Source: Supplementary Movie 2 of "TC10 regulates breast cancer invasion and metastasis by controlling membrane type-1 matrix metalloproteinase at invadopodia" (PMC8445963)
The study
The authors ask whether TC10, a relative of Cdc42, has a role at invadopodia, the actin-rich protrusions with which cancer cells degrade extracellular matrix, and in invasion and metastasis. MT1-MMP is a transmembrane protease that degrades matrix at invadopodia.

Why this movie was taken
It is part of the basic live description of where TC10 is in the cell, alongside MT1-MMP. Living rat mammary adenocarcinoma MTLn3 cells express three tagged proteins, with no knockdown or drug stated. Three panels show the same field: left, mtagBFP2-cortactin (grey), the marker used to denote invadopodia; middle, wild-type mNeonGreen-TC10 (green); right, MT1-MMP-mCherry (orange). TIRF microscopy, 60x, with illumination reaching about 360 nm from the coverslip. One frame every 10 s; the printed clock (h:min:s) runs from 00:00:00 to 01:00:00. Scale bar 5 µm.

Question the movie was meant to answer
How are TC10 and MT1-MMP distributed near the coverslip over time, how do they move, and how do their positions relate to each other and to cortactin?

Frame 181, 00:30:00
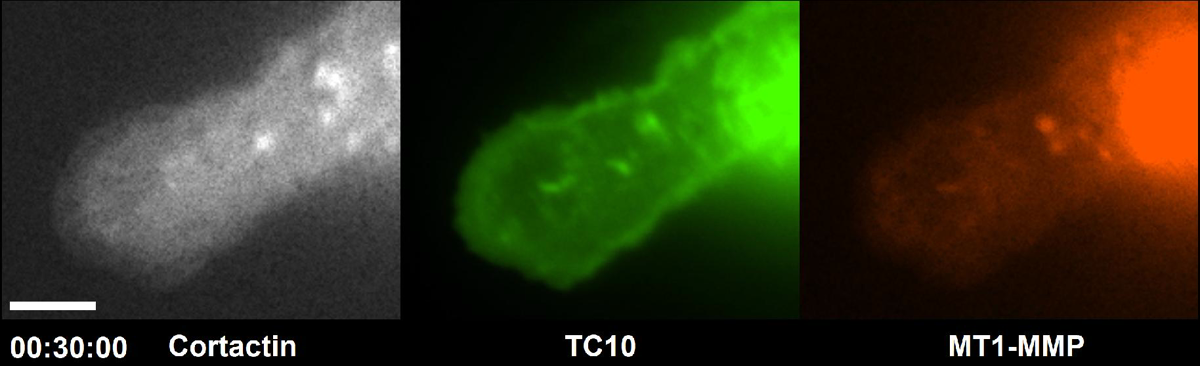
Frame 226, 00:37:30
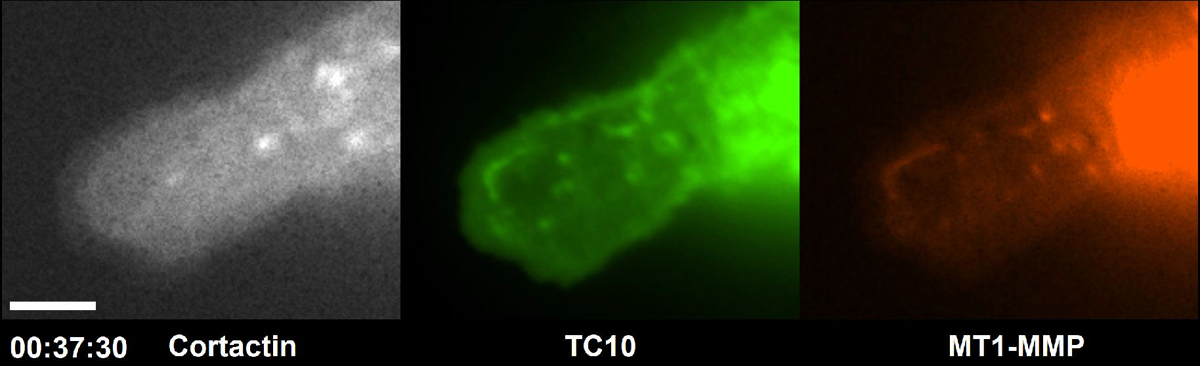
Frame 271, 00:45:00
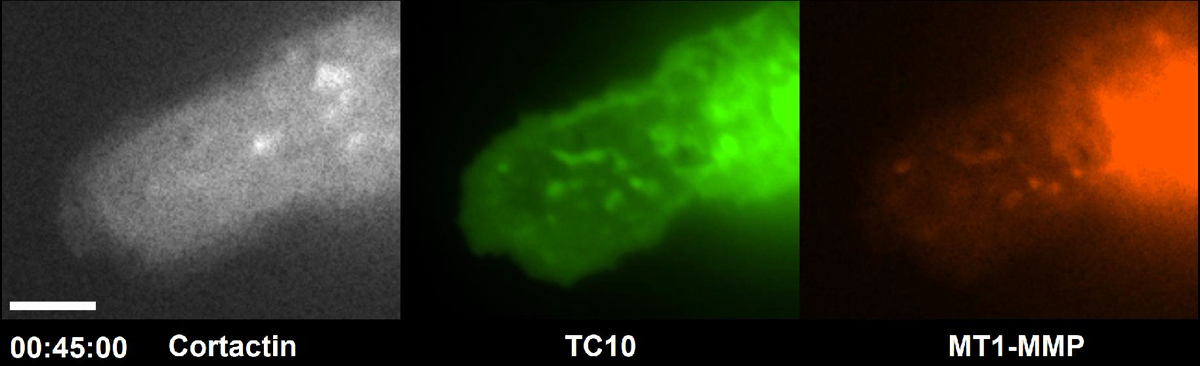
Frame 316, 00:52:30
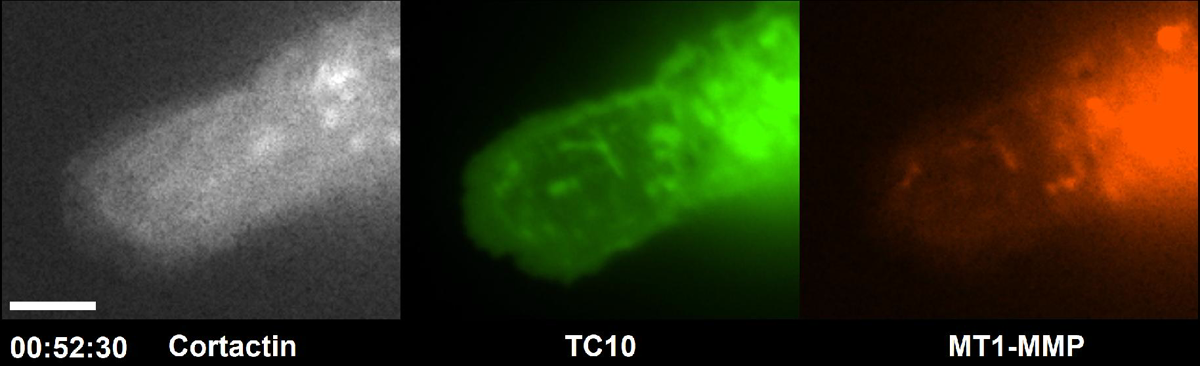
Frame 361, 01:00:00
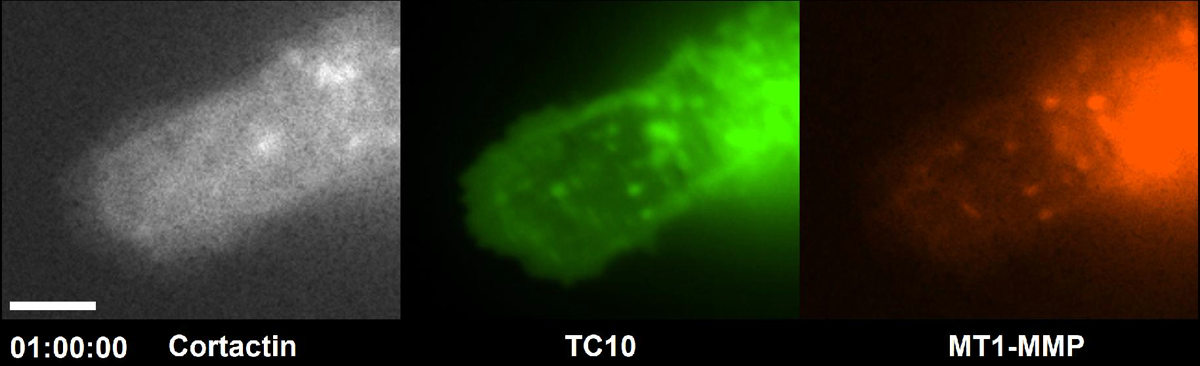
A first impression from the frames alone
A shared endosome loses its MT1-MMP within one 10 s interval but leaves TC10 beside the invadopodium candidate. Seen: a curved body about 2 µm long and rich in both proteins sits near the punctum from 46:50. Its MT1-MMP signal vanishes between 48:50 and 49:00, while TC10 drops less and stays as a cap to 52:30 and later. Known: surface MT1-MMP is supplied by exocytosis from endosomes, and TC10 works with the exocyst in other cells. Inference: the two proteins part at this site. Either MT1-MMP was released or left in a sub-carrier while TC10 stayed on the acceptor membrane, or the MT1-MMP-bearing part moved out of the evanescent field. This is the best single candidate for a delivery event, but no spread of signal and no gain on the punctum were seen.

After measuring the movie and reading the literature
Both proteins vanish together; green patch was older
In one event in one cell, a tube-shaped carrier near a possible invasive foot lost TC10 and MT1-MMP in the same 10-second step, and the TC10 seemingly "left behind" is an adjoining patch that was there before the carrier arrived.

The claim was that, beside a candidate invadopodium, a carrier lost its MT1-MMP while its TC10 stayed. The decisive test of delivery, pH-sensitive MT1-MMP imaged fast, cannot be run on these files; whether anything fused is untested.

The sudden loss is real. A tube about 1.8 µm long, rich in both proteins, appeared between frames 281 and 282, stayed about two minutes, and was gone between 294 and 295, 1.2 µm from the punctum. Focus, splicing and saturation do not explain it.

The parting is not supported in this one event. In the tube's footprint TC10 fell about 40 and MT1-MMP 58 grey levels in the same frame. TC10 in the tube strip went 140, 182, 141 before, during and after; MT1-MMP went 146, 198, 141. The "cap" is an adjoining patch, visible before the tube came, at 182 just before arrival and 179 just after departure. The first reader took two overlapping green structures for one. Against this, the patch had been brightening and ends slightly brighter, so a small TC10 deposit is not excluded.

Across this movie, joint loss is the rule: 26 of 26 losses with clear TC10 in frames 100-360, 44 of 46 in the whole movie, 12 of 12 near the punctum. An injected positive control shows that full retention would have been detected in 26 of 26, though 30% retention would mostly be missed. With the loosest settings up to 21 of 163 events look retained. In Movie 3, 9 of 46 unclipped losses kept more than half of their TC10, including the only one near its punctum. Those values come from approximate colour inversion, so parting elsewhere remains possible but unproven, and I do not generalise beyond this movie.

Losses are not confined to the punctum (44 of 62 lie farther than 2 µm away), but whether they are commoner near it depends on the setting.

Departure of the whole tube is an inference. No gain appeared on the punctum or in surrounding rings, but full fusion would add only 2-3 grey levels after 10 s.

The paper circles this punctum in Fig. 1f and reports shared, moving, transient TC10/MT1-MMP structures, stopping at 42:50. Supplementary Fig. 2 shows TC10 on secretory and recycling compartments in still images. TC10 vesicles that disappear are known in neuronal cells. What is added is the timing of one joint loss and a count; interest is low.

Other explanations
(1) Selective MT1-MMP release with TC10 kept on the acceptor membrane: against, strip TC10 returned to pre-arrival level and the patch predates the carrier; for, the patch ends a little brighter and Movie 3 has 9 of 46 possible retentions. About 5% here. (2) Full fusion with both proteins spreading: not excluded. Spread over a 2.8 µm disc (assumed diffusion for 10 s) predicts only +2 to +3 grey levels, about the size of the drift. About 15-20%. (3) Fission with only the MT1-MMP part moving away: against, equal footprints and TC10 back to baseline; about 3%. (4) Bleed-through faking the TC10 loss: against, where MT1-MMP contrast exceeds 25 the 5th percentile of TC10 contrast is 4.7 (under about 0.2), whereas the TC10/MT1-MMP loss ratio is 0.69. (5) Focus, bleaching or splice: against.

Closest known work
Nearest: PMC8445963 (source, opened): same cell and punctum, TC10 and MT1-MMP on shared moving structures with transient overlap. Left as new: only the timing of one joint loss and the count of joint losses; no new mechanism. PMC3817099 (opened, passages): TC10 vesicles move in and out and sometimes disappear, TIRF fusion examples and dual-colour TC10/L1 in PC12 cells; different cargo, faster imaging. PMC6599030 (opened, passages): MT1-MMP on VAMP3 vesicles, MT1-MMP-pHluorin exocytosis every second by TIRF in RPE1 cells; the assay needed, TC10 not found in the passages read. PMC9355896: search abstract only. Monteiro 2013 (WASH/exocyst, MT1-MMP): seen only as a reference, not opened.

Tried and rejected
Misregistration: best shift within about 1 px in every tenth frame 200-360; in the neck crop it goes to -1 to -3 px after 295 in several frames, when the carrier is gone and the channels hold different structures. Focus jump or splice: rejected. Saturation: none at the loss. Spread: none seen, power low. Arrival images matched less well (0.82, centroids about 9-10 px apart), so arrival is not shown to be as clean as loss; and ordinary frames can reach correlations of 0.87 (median 0.41), so 0.90 alone is weak and the return to baseline carries the argument. Movie 3 distances in a check used a wrong punctum (scale bar); a check replaces them. Without excluding clipped pixels, 12 of 58 Movie 3 events kept over half of the TC10. Six Movie 3 frame pairs viewed showed no clear isolated parting, but not all candidates were viewed. Median colour-inversion residual 10.7.

